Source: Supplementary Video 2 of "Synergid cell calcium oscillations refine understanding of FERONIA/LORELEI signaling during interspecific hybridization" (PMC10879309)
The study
In flowering plants the pollen tube carries sperm to the ovule, where two synergid cells flank the egg. The authors film calcium in Arabidopsis thaliana synergids as pollen tubes of the same species, other species or a mutant arrive, using wild-type or signalling-mutant females.

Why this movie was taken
It is a same-species cross with a lorelei (lre) mutant female and wild-type A. thaliana pollen. LORELEI is a GPI-anchored protein, a co-receptor of the receptor-like kinase FERONIA. Synergids express the FRET calcium sensor Yellow Cameleon 3.6 (MYB98:YC3.60); the YFP/CFP ratio, which rises with calcium, is calculated within regions drawn around the synergids. The pollen tube expresses LAT52:dsRed (red/pink). Single view of a dissected pistil on pollen growth medium, confocal microscopy. The methods give one image every 10 s, from before contact to 1 h after; no clock, scale bar or colour key is visible in the frames supplied.

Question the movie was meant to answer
What happens to the synergid calcium signal, and to the pollen tube and synergids, over the time of pollen tube arrival when the female lacks LORELEI?

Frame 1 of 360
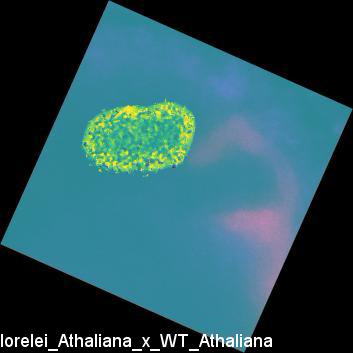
The two synergids sit side by side at the micropylar end of the female gametophyte, next to the egg, and act as the receiving station for the pollen tube. They secrete LURE peptides that guide the tube in. In wild-type ovules, earlier work shows that FERONIA and its co-receptor LORELEI, acting at the synergids' filiform apparatus, sense the arriving tube and are needed for cytosolic calcium oscillations, which start once the tube touches the synergid (PMC8976062). The tube then bursts, releasing its two sperm, and the receptive synergid degenerates. In earlier studies of *lre* females, tubes are still attracted, but many fail to burst and keep growing inside the ovule. This cross therefore asks which calcium responses survive without LORELEI, and whether tube and synergids still meet their usual fates.

At this moment the synergids look intact. YC3.60 reports a fairly even ratio across their interior, at about two-thirds to three-quarters of the display range, with no hotspot confined to the side facing the tube. The scale isn't calibrated, so this could be a resting level. The speckled higher values around the rim probably reflect weak sensor signal there rather than raised calcium. The wild-type tube, marked by dsRed, has already curved toward the synergids, and its faint leading part ends close to their near side, presumably the micropylar end. Whether it has touched them can't be resolved, and nothing indicates that it has burst.

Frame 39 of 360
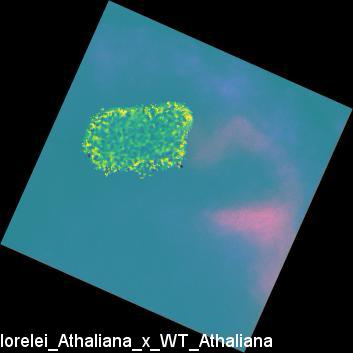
The *lre* synergids probably produce brief calcium transients at the end facing the tube. The YC3.60 ratio there jumps for one or two images at about 20 s, 2 min and 4 min, while the opposite end shows no matching rise. In the first, two rounded lobes, presumably the tips of the two synergids, light up together. The rises are small, spread only partly into the interior and don't become a wave. Their repeated place, the micropylar end where the filiform apparatus lies, argues against random rim noise. In wild-type synergids, oscillations begin once the tube touches them (PMC8976062), so the tube may already be in contact, although the frames don't resolve it. A weak response would then persist without LORELEI.

Beneath these blips the interior ratio falls smoothly, from about 72% to 63% of the display range. A steady fall at both ends fits sensor bleaching at least as well as falling calcium.

The wild-type tube changes little. Its strong dsRed segment keeps its place with at most a small extension of its pointed end, and the faint arc still ends beside the synergids. Neither burst nor degeneration is visible.

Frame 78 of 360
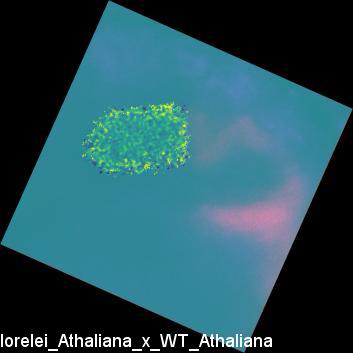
The *lre* synergids are mostly quiet, with one probable weak calcium transient about 2 min into the interval, when the YC3.60 ratio rises for an image or two in both halves of the end facing the tube. It doesn't spread across the interior. A brief high patch earlier, on the side away from the tube, stays in one part of the rim and is probably edge noise. The gap to the previous tube-side rise is about 4 min, so no regular rhythm shows here. The interior ratio continues its smooth fall, from about 63% to 56% of the display range, and the rim mixes in more low values, as expected if sensor signal is weakening. Both synergids still seem to be in place, with no sign of degeneration.

The wild-type tube's dsRed is redistributing. The strong segment now curves up into the faint arc leading to the synergids, while the stretch on its other side dims. The tube's cytoplasm may be moving forward along that arc, though a focal shift could look similar. The arc still ends beside the synergids. The dsRed stays confined, so there is no evidence of burst, and contact remains unresolved.

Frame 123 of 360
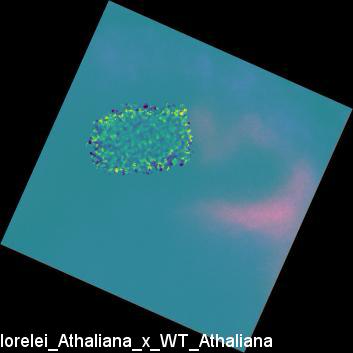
The *lre* synergids now show a weak but fairly regular calcium rhythm at the end facing the tube. YC3.60 reports four brief rises there, about 2 min apart, each lasting one or two images; the opposite end has no matching train. They barely enter the rest of the interior. In the companion wild-type cross, the tube-facing end also pulses every minute or two, but far more conspicuously, flooding toward the top of its scale. Synergids without LORELEI may therefore still sense the tube, but answer with small, local transients. The slow fall of the interior ratio goes on beneath them, from about 56% to 50% of the display range, probably with bleaching contributing. The paired cells keep their outline, with no sign of collapse.

The wild-type tube may be advancing along the synergids. A new faint dsRed band appears where the arc ended and lies along the synergids' micropylar face, reaching roughly a fifth of the pair's width further than before. Slow tip growth against the synergid surface would do this, at a much lower speed than a freely growing *Arabidopsis* tip; a buried stretch of tube coming into focus is an alternative. The strong segment stays in place. The dsRed remains confined, so burst isn't evident.

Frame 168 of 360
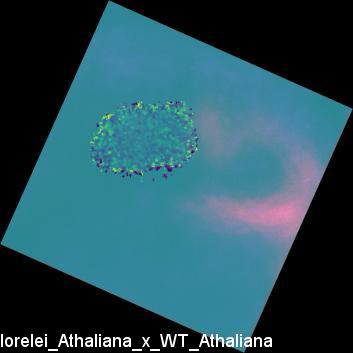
The *lre* synergids keep pulsing weakly at first. YC3.60 reports two more rises at the end facing the tube, about 1 and 3 min into the interval and again 2 min apart; the second is the strongest of the series so far and follows the whole tube-facing edge. Then the rhythm lapses and no clear transient follows for the last 4 min. The interior ratio drifts from about 50% to 44% of the display range, which fits bleaching or weakening sensor signal as well as falling calcium. The pair stays intact, although its measured outline reaches a little farther toward the tube; slight swelling or a small tissue or focal shift could explain that.

The wild-type tube shows up as a more continuous curve, running from the strong dsRed segment round the bend to the band along the synergids' micropylar face. That band gains brightness while its far end extends only slightly, so the tube has nearly stopped there and is probably filling with cytoplasm or coming into focus. If this is the leading end, it is lingering beside synergids that respond weakly, as reception without LORELEI might predict, but contact remains unproven. The dsRed stays confined, with no sign of burst.

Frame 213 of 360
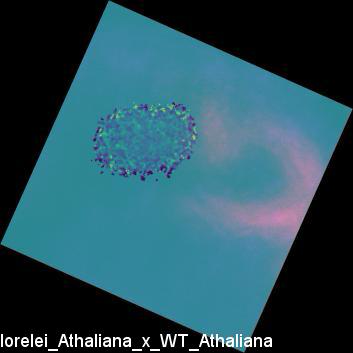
The *lre* synergids still give occasional weak calcium rises at the end facing the tube, now without a steady rhythm. About a minute into the interval the YC3.60 ratio rises modestly there for about half a minute. Two sharper rises follow, about 4 and 5 min in, the second clearly edging the tube-facing side, and then the ratio settles. None spreads across the cells. These resemble the earlier transients, so they are not a first response, and they come less often: either the signalling is running down or the dimming sensor hides smaller events. The interior continues its slow fall, from about 44% to 40% of the display range, and both synergids appear intact.

The wild-type tube's dsRed becomes relatively stronger in the bend for most of the interval, and the band along the synergids' micropylar face keeps brightening while its end barely moves. Cytoplasm is probably accumulating near the stalled leading end, although a focal change could contribute. The dsRed hasn't spilled out, so burst isn't evident.

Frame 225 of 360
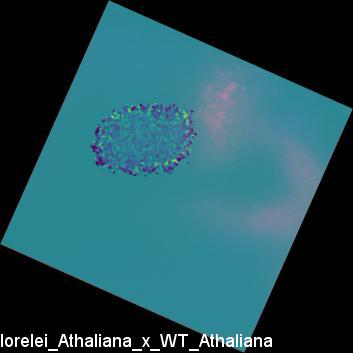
The wild-type pollen tube has probably burst beside the *lre* synergids. After little net change for over a minute, faint dsRed grains appear beyond the end of the tube's band, and within about 20-30 s a patchy, irregular cloud spreads past its old limit. This is far faster than tip growth and fits a pressurised tube releasing cytoplasm. The shank's dimming is not evidence of emptying: the whole field dims when the cloud is bright and recovers for one image in between, as it would if each image were rescaled to its brightest part. A sudden focal shift could mimic part of the event, but wouldn't easily produce a grainy cloud in a new place. The leading end was therefore probably the band beside the synergids, not the pointed end of the strong segment.

The cloud lies outside the measured synergid region, so where the contents went, and whether sperm were delivered, is unclear. YC3.60 shows no rise beyond its usual flicker and the synergids' outline persists. In the companion wild-type cross, discharge floods the synergids with a ratio near the top of the scale and part of the sensor region disappears within about a minute; neither happens here. Earlier work shows that some tubes still burst in *lre* ovules.

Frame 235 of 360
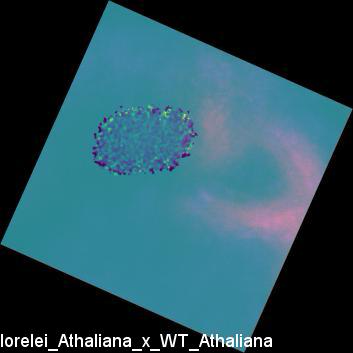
The discharge beside the *lre* synergids appears to be brief. Over the first 20-30 s the dsRed cloud condenses into an intense patch just beyond the tube's end, several times brighter relative to the shank than before. Within about 20 s more it becomes diffuse and grainy, and it keeps fading. A pulse of cytoplasm released and then diluted would probably look like this.

The bend and strong segment nearly vanish while the patch peaks, then return in their old places along with the background. An emptied tube wouldn't refill so fast, so brightness rescaling explains this, and the shank keeps its dsRed. That doesn't argue against a burst: in the companion wild-type cross the shank also stays bright after the tube has clearly discharged. A passing focal shift remains possible, so burst is probable rather than proven.

The synergids keep their outline, and YC3.60 reports no spike or wave, only rim flicker and an interior ratio that is flat or slightly lower. Neither a strong calcium response nor collapse has followed within about 2 min of the cloud's appearance, unlike the flood and rapid shrinkage in the wild-type companion. Sperm delivery can't be judged.

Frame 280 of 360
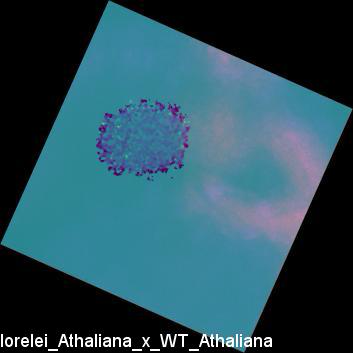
The *lre* synergids give one more brief calcium rise soon after the probable burst. About 20 s into the interval, some 2 min after the cloud appeared, the YC3.60 ratio jumps for one image along the whole end facing the tube, as strongly as any earlier transient, without spreading inward. It is local and tiny beside the flood seen at discharge in the companion wild-type cross. Nothing comparable follows, and the interior ratio drifts from about 38% to 34% of the display range.

The sensor-bearing region then gradually shortens by about a tenth, a little more from the tube's end, and becomes rounder. Loss of turgor or early degeneration of one synergid could do this, but so could tissue movement, a focal shift or sensor fading below detection. There is no abrupt collapse.

The wild-type tube's dsRed beside the synergids brightens slightly over the first few minutes and then declines, with no new tip growing from it. Another patch strengthens over the same few minutes farther along, away from the shank, and persists; it could be spread contents, another tube section or refocused tissue. The shank dims and blurs but keeps dsRed. Burst remains probable, and sperm delivery can't be judged.

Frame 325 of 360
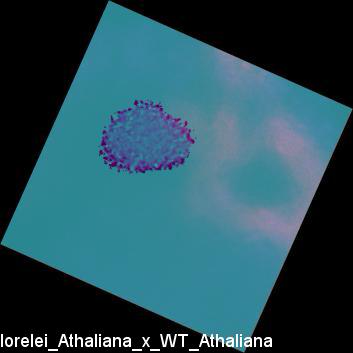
The *lre* synergids are calcium-quiet in this interval and haven't collapsed about 17 min after the probable burst. YC3.60 reports no wave or spike, and the brief rises at the end facing the tube no longer stand out; either they have stopped or the weakened sensor can't show them. The interior ratio slips from about 34% to 29% of the display range and the rim is almost entirely low values. The sensor-bearing region shrinks slightly over the first few minutes, then regains its length and tapers toward the tube. That partial recovery weakens my earlier suggestion of turgor loss or early degeneration; tissue movement or focus now seems likelier, although one synergid dying unnoticed within the pair can't be excluded. Persistence would fit earlier reports that *lre* synergids don't collapse after tube reception (PMC8976062).

The wild-type tube's dsRed beside the synergids dims and then partly recovers together with the shank, so focus or display scaling contributes. The patch farther along persists and now merges with the haze and shank into a loose loop. An overgrown, coiling tube, known from *lre* ovules, could look like this, but no advancing tip is visible, so spread contents or out-of-focus tube fit equally well. Sperm delivery remains unresolved.

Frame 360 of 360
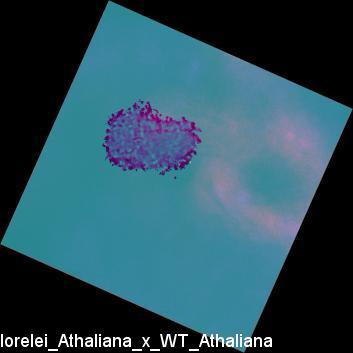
The *lre* synergids end the movie without a further calcium response, about 23 min after the probable burst. YC3.60 reports no wave or spike; the interior ratio slips from about 29% to 23% of the display range and the low-value rim widens, probably because the sensor signal is weakening.

Over the last 3 min or so, a notch forms and persists in the sensor-bearing region on the flank near the tube's end, giving it two unequal lobes, and the lobe nearest the tube reaches about a tenth of the region's length farther toward it. One synergid may be losing sensor or turgor at the notch, or the notch may mark the boundary between the two cells. The tube sharpens and shifts over the same period, so a focal or tissue shift is at least as likely, and neither cell clearly collapses.

The dsRed patch beyond the tube's end fades, while the tube's bend re-emerges as a smooth band close to the synergids. At least part of the loop is therefore real tube that still holds dsRed. That doesn't speak against the burst, because the shank also stays bright after discharge in the companion wild-type cross. No tip advances, so overgrowth isn't shown, and sperm delivery remains unknown.

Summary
Synergids guide the pollen tube in; in wild-type ovules, FERONIA and LORELEI help them sense it, driving calcium oscillations before tube burst and synergid degeneration. Here the *lre* synergids respond weakly and locally. YC3.60 reports brief, one- or two-image rises at the end facing the tube, from the first minute; between about 13 and 23 min they recur about every 2 min, then become sparse, with a last one at about 39 min. Beneath them the interior ratio falls smoothly from about 72% to 23% of the display range, which could be sensor bleaching as easily as falling calcium.

The wild-type tube lies curved near the synergids from the start. From about 13 min a faint dsRed band extends along their micropylar face and then nearly stops, although contact is never resolved. At about 37 min, dsRed appears within 20-30 s as a cloud beyond that band, peaks and disperses within about a minute: a probable burst. The synergids' sensor-bearing region shortens and rounds up by about 47 min, regains some length by about 54 min and is notched at the end, without clear collapse.

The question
The movie answers partly. Without LORELEI, synergids still make small transients at the tube-facing end (for example frames 3, 27, 81, 92, 105, 118, 141, 200 and 237), but no strong wave crosses the cells, either before or after the probable discharge (from frame 223). In the companion wild-type cross the tube-facing end pulses far more conspicuously, and discharge brings a flood near the top of the scale followed by rapid loss of part of the sensor region. Neither the flood nor the collapse happens here by frame 360, in line with earlier reports that *lre* synergids don't collapse after tube reception (PMC8976062). The display scales differ, contact time is unknown, and this is one ovule per genotype, so the weak response fits loss of LORELEI but doesn't prove its cause. Sperm delivery is invisible and a focal shift isn't fully excluded.

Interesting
1. Weak micropylar calcium transients seem to persist without LORELEI, about 2 min apart for 10 min while the tube creeps or waits beside the synergids. FERONIA might signal partially without its co-receptor, or the transients might be independent of that pathway. Confidence is moderate, because they stand out at the tube end and not at the opposite end but are small. Comparing peak size and timing across many *lre*, *fer* and wild-type ovules, with and without tubes, would test this.

2. The tube probably discharges without the calcium flood or synergid collapse seen in the wild-type companion. Burst might then have a LORELEI-independent or mechanical trigger, or the contents may have been released outside the synergid. Confidence is moderate. Z-stacks with labelled sperm and a synergid membrane marker, repeated across many *lre* ovules, would test this.

3. The YC3.60 ratio falls steadily from the first minutes, at both ends of the cells and without a step at the burst. Resting calcium could be declining, but bleaching is at least as likely; confidence in a biological cause is low. Unpollinated *lre* ovules imaged identically, separate CFP and YFP traces, and a calcium-insensitive sensor would separate these.

